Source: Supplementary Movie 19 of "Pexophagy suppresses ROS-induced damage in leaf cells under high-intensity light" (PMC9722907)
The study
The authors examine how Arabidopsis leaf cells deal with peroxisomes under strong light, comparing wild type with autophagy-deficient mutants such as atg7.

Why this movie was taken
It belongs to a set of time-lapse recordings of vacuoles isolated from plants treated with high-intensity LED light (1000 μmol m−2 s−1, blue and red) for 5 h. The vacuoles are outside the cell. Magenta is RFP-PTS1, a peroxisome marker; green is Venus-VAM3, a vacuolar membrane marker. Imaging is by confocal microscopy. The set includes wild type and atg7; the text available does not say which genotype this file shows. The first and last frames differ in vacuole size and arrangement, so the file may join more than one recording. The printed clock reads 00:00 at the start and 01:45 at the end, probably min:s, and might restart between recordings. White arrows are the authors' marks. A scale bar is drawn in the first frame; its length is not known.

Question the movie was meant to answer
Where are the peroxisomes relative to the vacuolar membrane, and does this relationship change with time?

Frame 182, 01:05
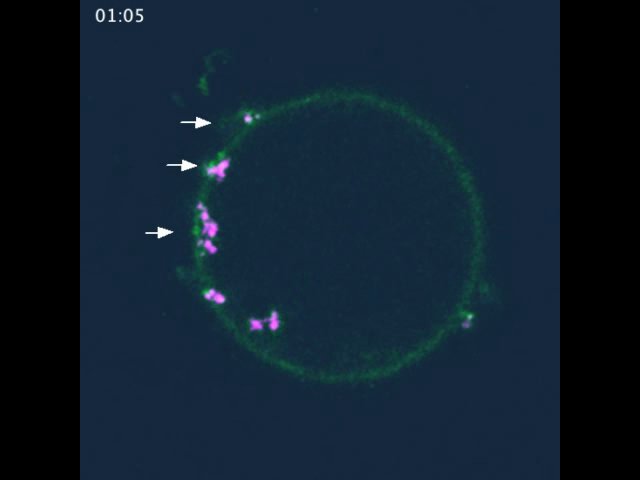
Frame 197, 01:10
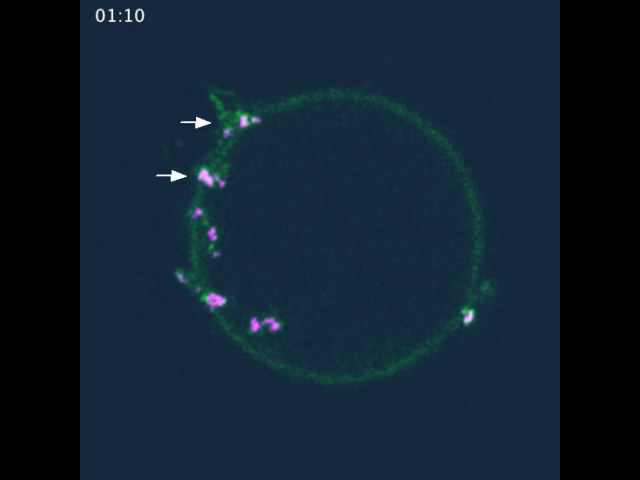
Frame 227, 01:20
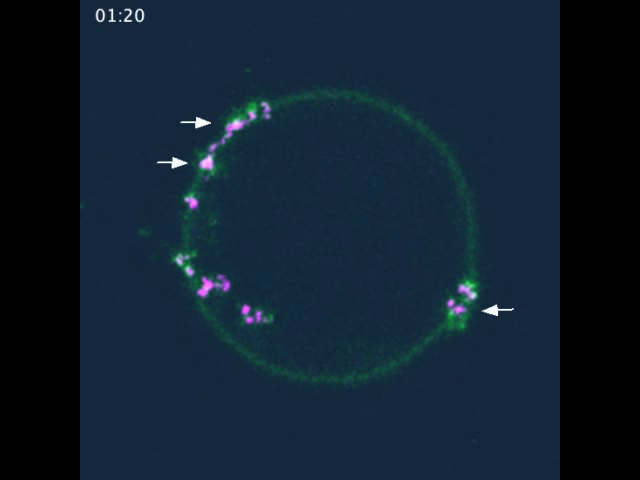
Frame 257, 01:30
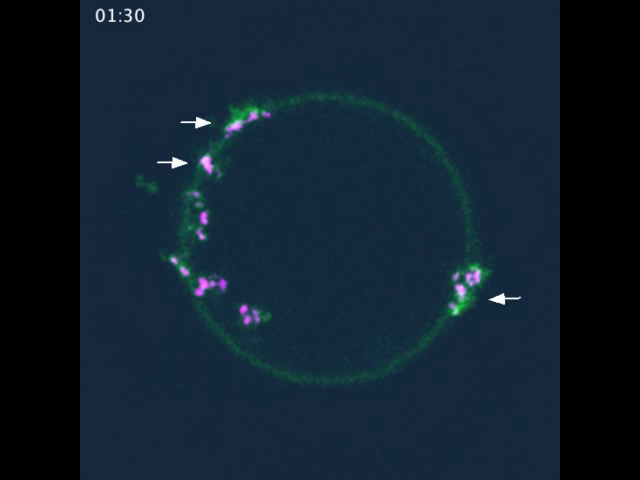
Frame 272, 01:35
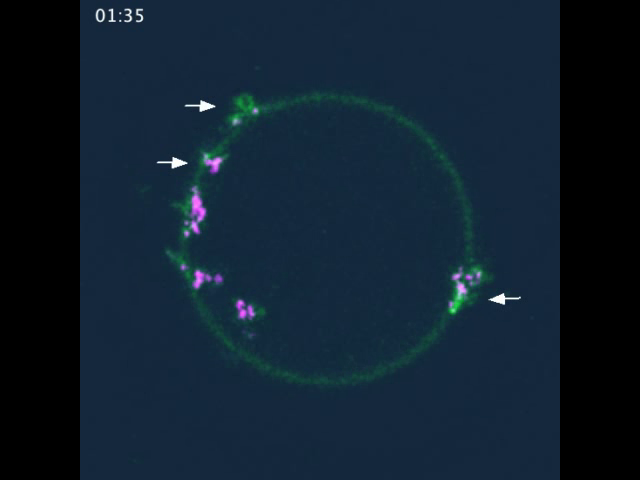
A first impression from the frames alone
Flank peroxisomes vanish and return while neighbouring groups stay recognisable. Seen: the flank cluster is dense at 01:05, a few beads at 01:10-01:15, absent at 01:20 with only VAM3 haze left, beaded again at 01:25-01:30 and dense from 01:35. Between 01:20 and 01:40 the inner group keeps much the same knot of bodies with the same VAM3 ring beside it, and the T-shaped cluster also keeps its form. Inference: my notes put the disappearance down to focus, but a large depth change should also have changed those neighbours. Either they extend further along the optical axis than the flank peroxisomes, or the flank aggregate really moved. A simple focus reversal fits poorly, because the inner group and the opposite cluster look different at 01:35 from how they looked at 01:05. If focus moved steadily one way, the aggregate could be a hollow shell or ring of peroxisomes around a VAM3-containing, RFP-poor centre, for example the wall of a membrane bulb.

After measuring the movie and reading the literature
Vanishing peroxisome cluster merely left the focal plane
On one isolated plant vacuole a clump of peroxisomes seems to vanish and return within half a minute, but the matching transmitted-light movie shows material still there, blurred, at that moment, so it most likely slipped out of the thin confocal slice.

What cannot be tested comes first: there is no stage record or z-stack for this vacuole, so whether the objective or the vacuole moved is unknown. This is one event on one atg7 vacuole, in 22 images 5 s apart.

The first reader saw a peroxisome clump on the left flank fade, almost disappear at 01:20 and return by 01:35. The pixels agree: RFP area falls from 577 px at 65 s to 171 px at 80 s and recovers to 551 px at 95 s. The contrast with neighbours is half right. Of six other groups, three on the left arc change and revert with the flank; the inner, T and right groups do not.

The key control is Movie 20, the Nomarski recording of the same vacuole, in register and in time. Without a pinhole, material outside the confocal slice stays visible but blurred. At 80 s the flank material is plainly there, and its sharpness is lowest at that moment in nine of nine analysis variants. Contrast polarity, which tells whether objects lie in front of or behind focus, falls in five of seven groups between 75 and 80 s and rises in six of seven between 90 and 95 s. A depth change shared by most of the vacuole, out and back, is the simplest account. Dispersal or loss of the marker is not.

Some measurements go the other way. T and bottom do not join the first polarity step, and inner does not join the second. Blurred flank images from 65 and 100 s match the 80 s image poorly (0.65 and 0.42), though those from 75 and 85 s match well (0.84 and 0.87). The right cluster's RFP does not mirror. The reader was right that a pure focus reversal is too simple; a small tilt of a floating vacuole would account for the rest, but that is inference, since tracking was too weak to fit it.

The hollow shell needs steady one-way focus, which the polarity reversal contradicts. In dense frames the clump is filled, about twice as bright in the core as at the rim, though no z-stack excludes a cavity.

The opening frames contain another focus dip with RFP vanishing and returning, and the one other testable vacuole, in Movie 22, does the same with section radius. Supp. Fig. 29c shows a peroxisome mass fading with depth.

The paper prints this vacuole in Fig. 6c without discussing the gap. Nothing biological is left as new; the use is a caution against reading single-slice changes, as in Supp. Fig. 27c, as peroxisome dynamics.

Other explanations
1. The flank aggregate moved axially by itself, about 8%. For: 3 of 6 other RFP groups do not revert, and only the flank has a sharpness minimum at 80 s (1 of 7). Against: polarity steps are shared by 5 of 7 and 6 of 7 groups; in-plane shift 65-105 s (-15,-24 px) resembles inner (-18,-21) and T (-21,-23); misfit to the other groups' rigid motion is below their own rms at 6 of 8 times, above it at 70 s (1.7 against 1.3) and 75 s (5.6 against 3.4).
2. Hollow shell round a VAM3 core, about 3%. It needs steady one-way focus; polarity reverses in 6 of 7 groups. Filled in its dense frames (60, 95, 100 s: solidity 0.69 to 0.78, core/rim RFP 1.9 to 2.2), beaded only on either side of the gap (0.31 to 0.40; 0.9 to 1.2). The bead frames alone would fit a ring, and no z-stack excludes an internal cavity.
3. Pure focus reversal of an unmoving rigid vacuole, below 5% as a full account: right and inner groups do not mirror.
4. Real dispersal/regrouping or RFP loss, below 1%: material persists in Nomarski.
5. Splice or display artefact, below 1%: clock, wall and Nomarski are continuous.

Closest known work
Nearest, opened: PMC9722907 (source). Same: this vacuole in Fig. 6c and Movies 19/20, and a z-series (Supp. Fig. 29c) in which another atg7 peroxisome mass fades with depth. Different: the flank gap is not discussed. Left as new: nothing biological, only the caution that single-slice changes here follow focus.
PMC4411111 (opened in part): vacuole bulbs are folded tonoplast spheres that can hold organelles, background for the 'bulb wall' idea; no peroxisome shells on isolated vacuoles in passages read.
PMC3986517 (opened in part): atg2, atg7, atg18a aggregate peroxisomes; nothing on aggregate depth in passages read.
PMC5943362 and PMC6901504: abstracts only (autofocus in yeast; microautophagy in starved root cells), not this phenomenon.

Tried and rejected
Section radius as depth gauge: useless near the equator. Single 2D rigid motion: residuals reach 13 px and some tracking is weak (cc 0.34 to 0.5), so tilt is not fitted. Raw Nomarski band-pass SD also dips at 80 s (2.1 against 2.8 at 60 and 100 s). Blurring distant (65, 100 s) flank images to reproduce 80 s: weak or failed. The polarity test was devised after seeing a check, then repeated over 9 variants; the variants are not independent and no p value is claimed. VAM3 between beads not taken as a membrane core (25 to 45 grey levels in all frames, includes RFP fringe). Literature searches found no direct match.

